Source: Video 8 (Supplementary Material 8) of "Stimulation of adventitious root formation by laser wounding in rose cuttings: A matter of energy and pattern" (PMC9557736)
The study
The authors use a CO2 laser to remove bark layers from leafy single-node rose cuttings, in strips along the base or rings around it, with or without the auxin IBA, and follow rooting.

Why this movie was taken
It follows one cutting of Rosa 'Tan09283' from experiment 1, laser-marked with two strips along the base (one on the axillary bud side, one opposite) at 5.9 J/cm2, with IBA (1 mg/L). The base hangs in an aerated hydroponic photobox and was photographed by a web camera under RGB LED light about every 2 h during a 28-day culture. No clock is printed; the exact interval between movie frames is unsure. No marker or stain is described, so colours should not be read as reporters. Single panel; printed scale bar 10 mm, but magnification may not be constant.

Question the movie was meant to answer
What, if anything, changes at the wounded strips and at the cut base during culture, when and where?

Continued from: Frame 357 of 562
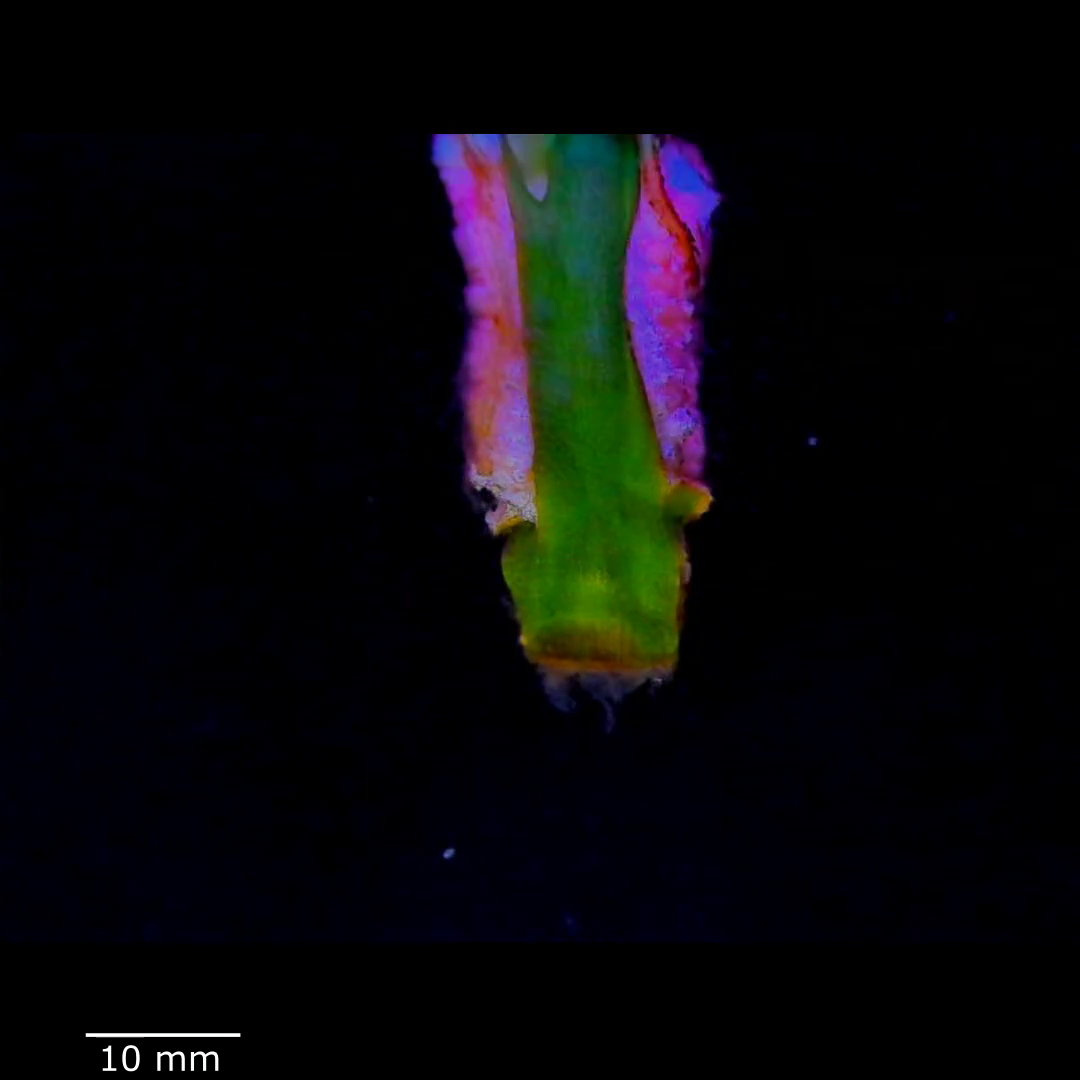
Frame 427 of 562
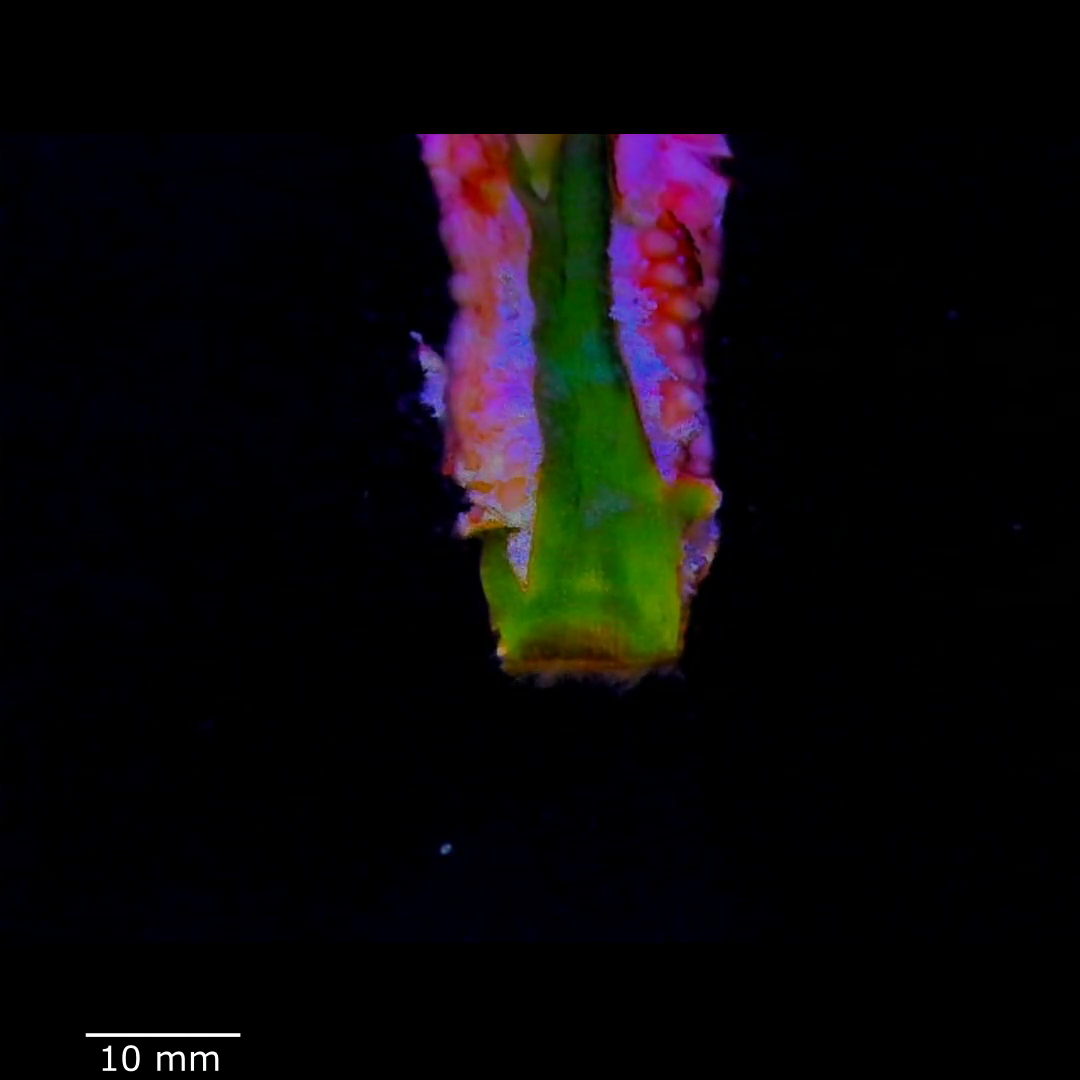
The base is swelling faster than its bark can stretch, so the bark is splitting, over probably three to six days. Below the first strip a hairline crack gradually opens into a wedge nearly 4 mm long, filled with pale, grainy tissue. Similar tissue now bulges beneath the opposite bark lip, where the blister was. The cut end widens by about 2 mm. Callus from dividing cells near the cambium is probably pushing through these tears.

Both strips also thicken, and their callus probably creeps over the bark between them, which looks 1–2 mm narrower. On the opposite strip, rounded bumps about 2 mm apart gradually stand out in a row. They could be callus lobes following the laser's pattern, or root primordia pressing outward; only elongation into tips would prove roots.

A ragged flake lifting from the first strip is probably loosened callus or film. The dark gap there partly fills. The damaged band stays near 3 mm, while the slime beneath has shrunk to a short fringe.

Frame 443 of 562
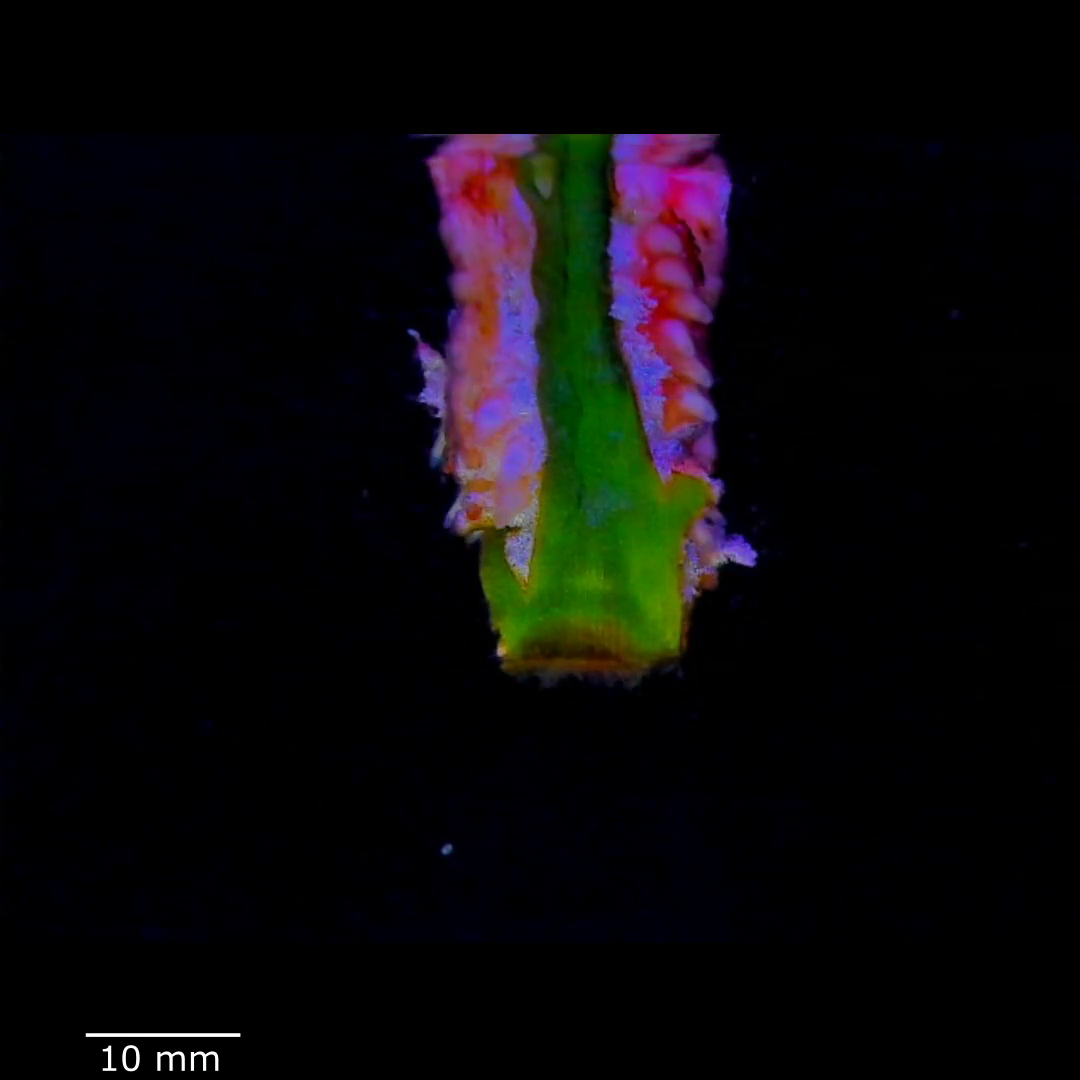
Roots are now very probably emerging from the opposite strip, over somewhat less than a day. The row of rounded bumps gradually lengthens by about 1–1.5 mm into smooth, tapered tips, which point outward and slightly downward while the bark beside them stays put. This steady, directional growth favours root primordia over callus lobes, the two readings I left open. Their meristems are probably dividing while cells behind elongate, pushing the tips through callus where bark was removed. The roughly 2 mm spacing might follow the laser pattern or the vascular tissue.

On the first strip, rounded bulges rise gradually in the lower callus, and small pale points appear along its outer edge and lower end by the last frame. These may be younger roots, or callus and film. Below the opposite bark lip, a ragged tuft juts out abruptly, more like callus dislodged by growth beneath than a root.

The cut end shows no root or measurable swelling, so visible rooting is concentrated at the strips.

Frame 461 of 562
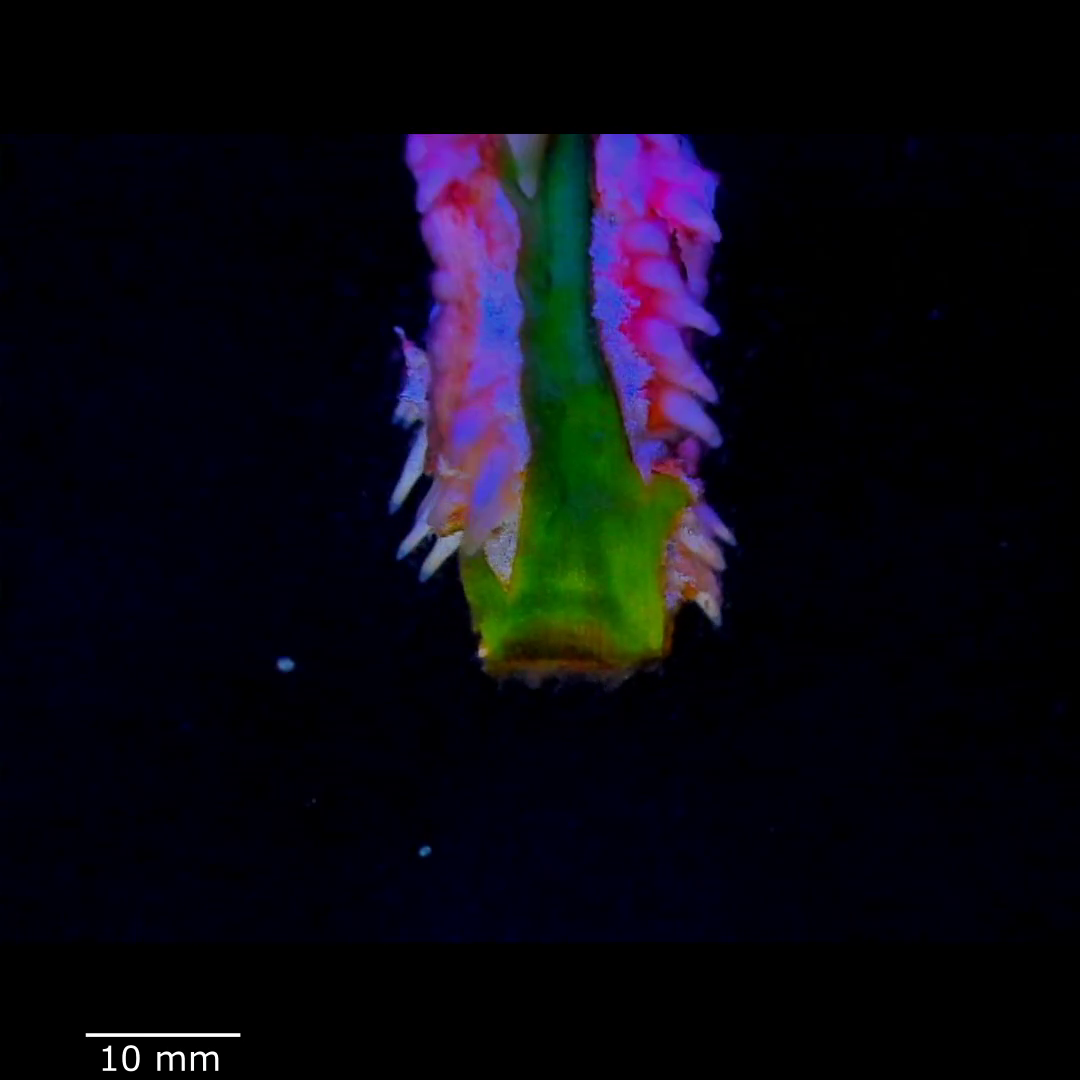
Both wounded flanks are now rooting vigorously, over just under a day. The pale points at the first strip's outer edge and lower end lengthen steadily by roughly 3 mm into smooth, tapered tips, settling my earlier doubt: they are young roots. On the opposite strip, the row of roots extends by about 2 mm. Cells behind each meristem are probably elongating, fed by leaf sugars. Most tips angle downward, as expected if they sense gravity, although their exit angle could contribute.

Below the opposite bark lip, several roots emerge through the pale tissue of the bulge first noted as a blister. The ragged tuft there is carried downward and largely lost as they extend, so it was probably loose callus or film pushed aside. Rooting thus includes the torn bark just below the strips. The rounded bulges in the first strip's lower callus also stretch downward, probably as roots.

The cut face still bears no root, and its damaged band stays near 3 mm. The pointed structure high on the stem does not lengthen, supporting a prickle.

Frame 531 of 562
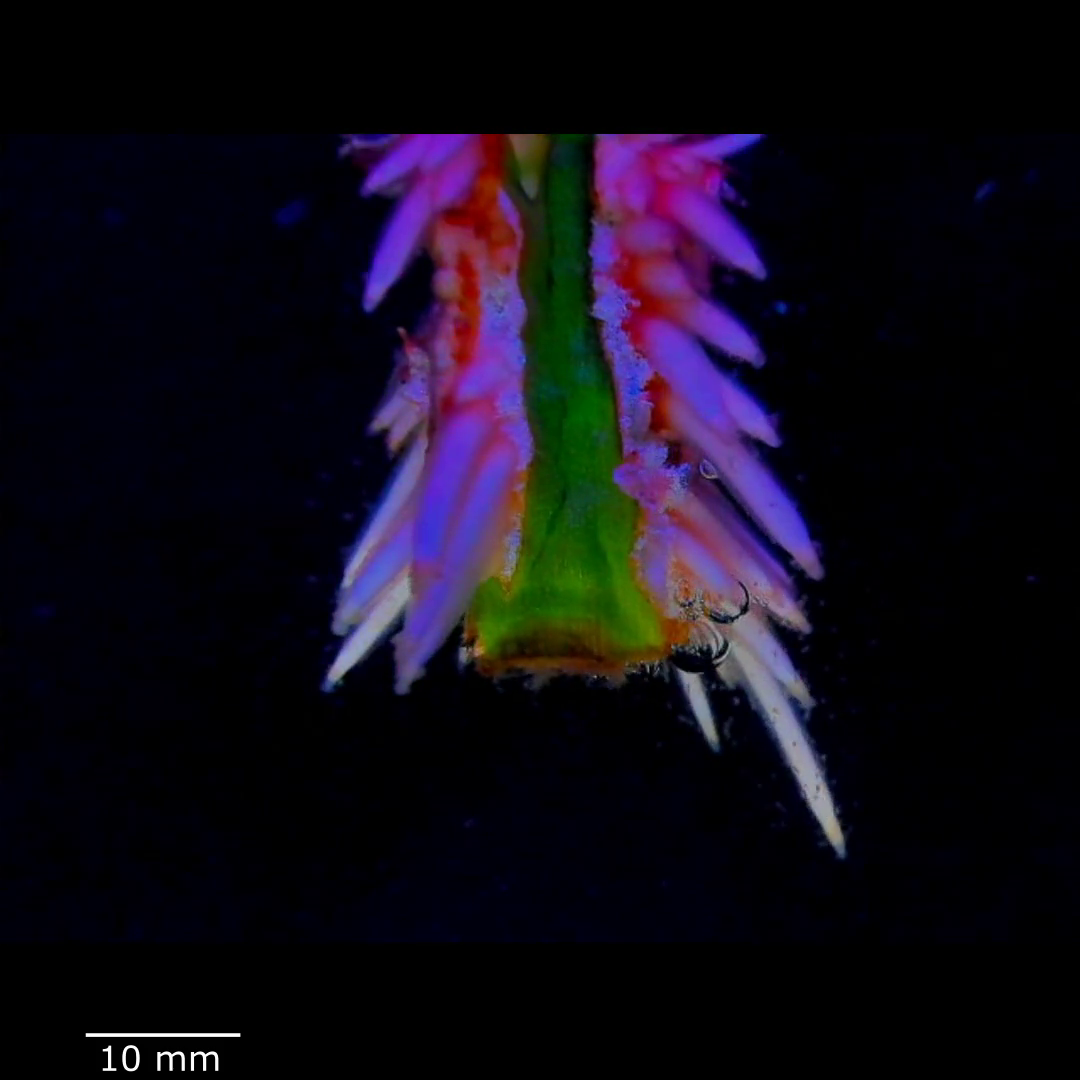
The cutting has shifted from starting roots to elongating them, over probably three to six days. The longest root, from the torn bark below the opposite strip, advances steadily by about 17 mm, without obvious slowing. Its meristem probably keeps supplying cells that elongate just behind the tip, fed by leaf sugars. Other basal roots on both flanks gain roughly 10 mm, whereas several higher up gain only 3–5 mm. This could reflect more auxin and sugar near the base, or earlier emergence there. Roots still point outward and down, and no lateral branches are visible.

The opposite bark lip persists while roots lengthen beneath it, then abruptly disappears late, leaving lumpy callus exposed. Probably expanding tissue tore or folded it away.

About midway, a short root appears beside the cut rim on that flank and reaches about 5 mm. Trapped bubbles hide its base, so it may arise from the split bark. The cut face itself remains unrooted, its damaged band near 3 mm.

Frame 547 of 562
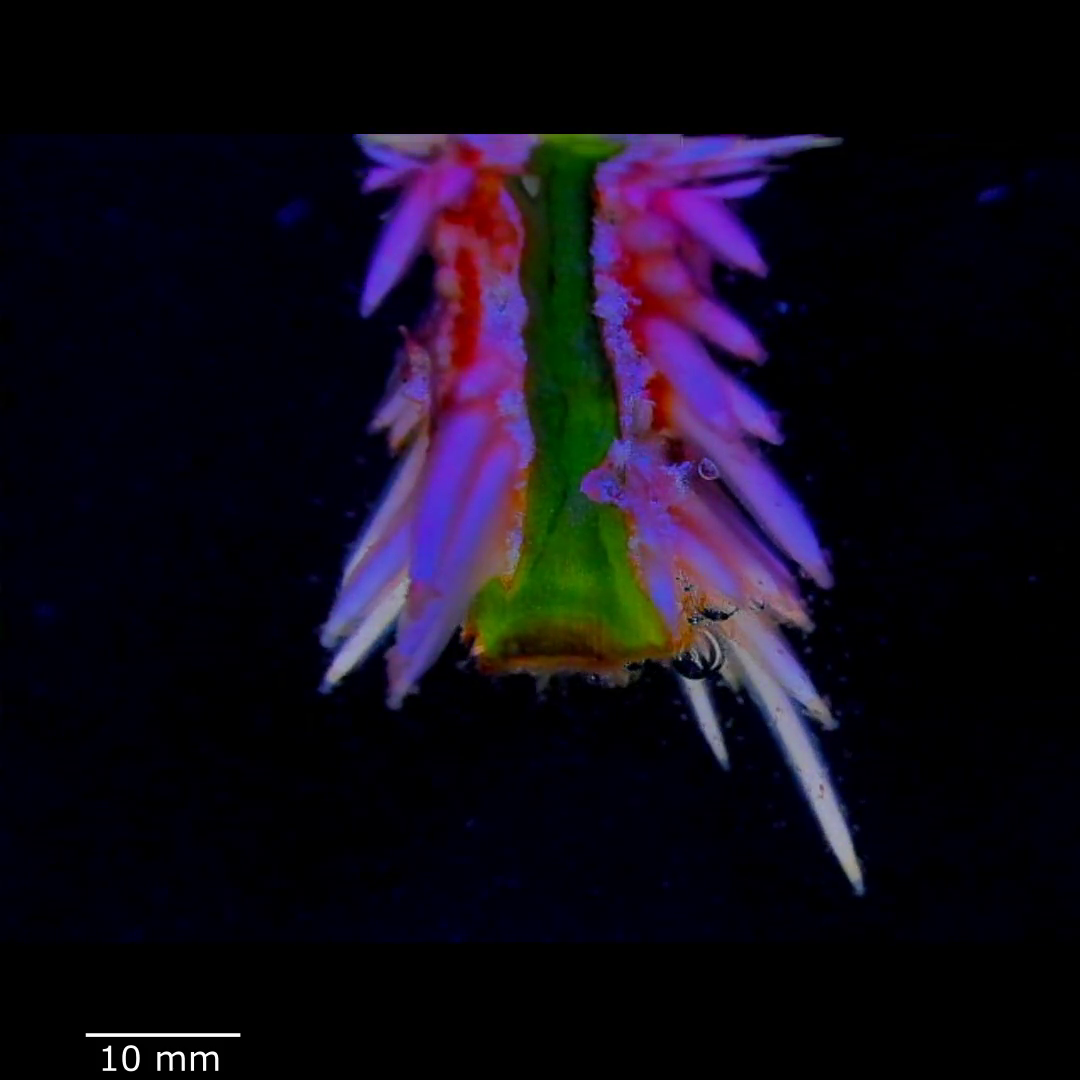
The cutting is still lengthening its roots, now unevenly, over probably about a day. The longest root below the opposite strip gains nearly 3 mm, somewhat less per frame than before. This may be real slowing as more roots share the leaf's sugars, though growth toward or away from the camera could hide some length. The short root beside the cut rim adds about 1.5 mm, and several basal roots on both flanks add 1–2 mm. Roots higher on the strips gain 1 mm or less, so elongation remains strongest near the base.

Where the bark lip was lost, a callus lobe creeps about 2 mm over the neighbouring bark, fastest at first. Cells freed from the lip's pressure are probably expanding, or growing roots are pushing the lobe sideways. Below it, a narrow, root-like process extends downward along the bark edge.

The waterline falls into view, probably through evaporation and leaf uptake, so the splayed roots there may be partly reflections. The cut face remains unrooted, its damaged band near 3 mm.

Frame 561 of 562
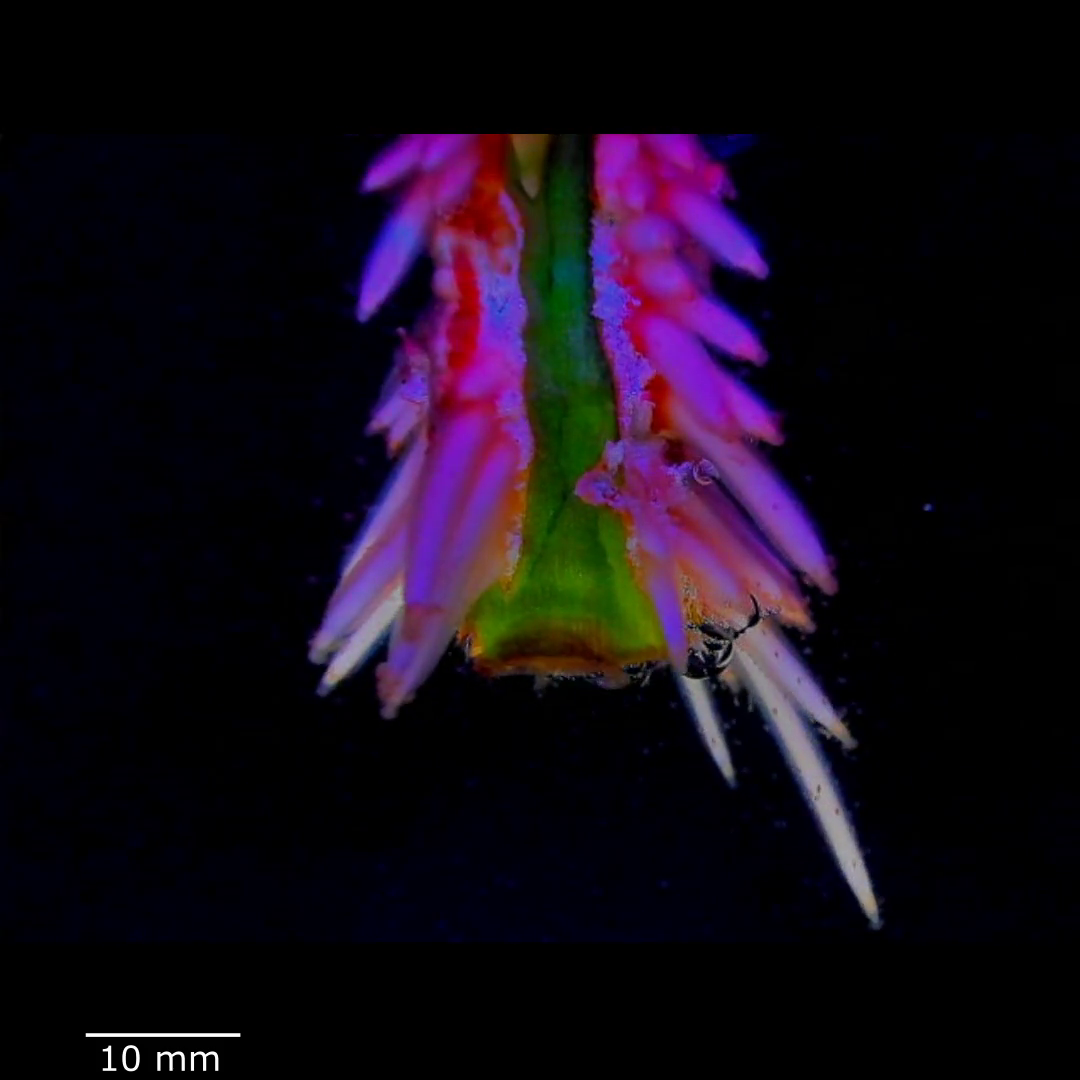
The cutting is still investing in root elongation, over probably about a day, with the fastest gains near the base. The narrow process below the former bark lip extends steadily by 2.5–3 mm to the level of the cut rim. Its smooth taper settles it as a root, with a meristem probably supplying cells that elongate behind the tip. The longest root adds about 2.4 mm, nearly its previous pace per frame, so there is little sign of further slowing. Neighbouring basal roots gain roughly 1–2 mm, and those higher on the strips about 0.5 mm or less. No laterals are visible.

The callus lobe barely advances, probably because its release from the lip is largely spent. The splayed roots at the top vanish abruptly as the waterline rises, so they were largely reflections.

The prickle and 3 mm damaged band persist, and the cut face remains unrooted. In this cutting, callus and then roots arose mainly from the strips and torn bark below; without an unlasered cutting, cause remains untested.

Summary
The cutting lost its roots and regenerated new ones from stem tissue, probably fuelled by leaf sugars and directed by leaf auxin plus the supplied IBA. Many frames repeat the previous photograph; about 314 distinct ones at roughly 2 h each give 26 days, close to the stated 28, so one frame is about 1.1–1.2 h and the days below are approximate. Apart from a discoloured band that stays about 3 mm high above the cut, the first days were quiet. A raised edge appeared on one strip by frame 67 (day 3), and callus was very probable on both by frame 117 (day 5–6) and clear by frame 265 (day 13). The stem below the strips also thickened under its bark: about 6 mm wide until day 6, 8 mm at frame 265, 11 mm at frame 351 (day 17) and 14 mm by frame 427 (day 21), when its bark had split. Roots emerged around frame 443 (day 21–22) and lengthened until the end, the longest by about 22 mm after frame 461. Cells near the cambium or phloem probably made both callus and primordia; in another rose, roots traced to the vascular bundles (PMC11350080). The movie shows only the surface, and callus before roots does not prove that roots arose from callus.

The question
The movie answers where clearly, when partly and why not at all. Both strips formed callus (frames 117–265), then roots (frames 443–461), while the bark between them stayed rootless and was partly overgrown by callus. The stem just below the strips swelled gradually (from about frames 165–265), split (frames 351–427) and also produced roots, including the longest (frame 561). The cut base widened, but its face showed no root. One short root near the rim had a hidden origin, and slime hid the face for much of the time, so small callus there could be missed. One cutting, without unlasered or IBA-free controls, cannot show what the laser or auxin caused. The paper's other three movies also show laser strips, so none is an unlasered control, and I do not know their treatments. In one, the strips made callus but roots came from callus at the cut end; in another, roots came from near the base; in the third, none appeared. A laser strip alone is therefore not enough for rooting along its length.

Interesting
1. Root bumps on one strip stood in a row about 2 mm apart (frame 427) and became roots. Spacing could follow the laser's scalloped pattern, the vascular tissue or inhibition between primordia. In another movie of the set (Video 7), strip callus also formed a regular row of lobes that never became roots, so a row alone need not mean primordia. I am fairly sure of the row, unsure of the cause. Vary laser line spacing and section the strips before emergence.

2. Bark below the strips, apparently unlasered, began swelling days before it split and rooted. The strip's lower end may interrupt phloem and auxin flow, or wound signals and IBA may spread downward. In laser-wounded Rosa canina, auxin still accumulated toward the base and roots formed in the basal section, while new vascular tissue formed in the wounded sections (PMC11682910). I am confident of the swelling and splitting, not of the mechanism. Compare strips ending at different heights, with auxin reporters or measurements and early sections.

3. Basal roots lengthened faster than most roots higher on the strips (frames 461–561). The longest grew at a steady 5 mm per day, then at about 3.4 mm per day after frame 531. Auxin and sugar supply, earlier emergence or root competition could explain the difference. I am moderately sure, because roots pointing toward the camera look short. Track roots in three dimensions, align them by emergence time and remove some basal roots.

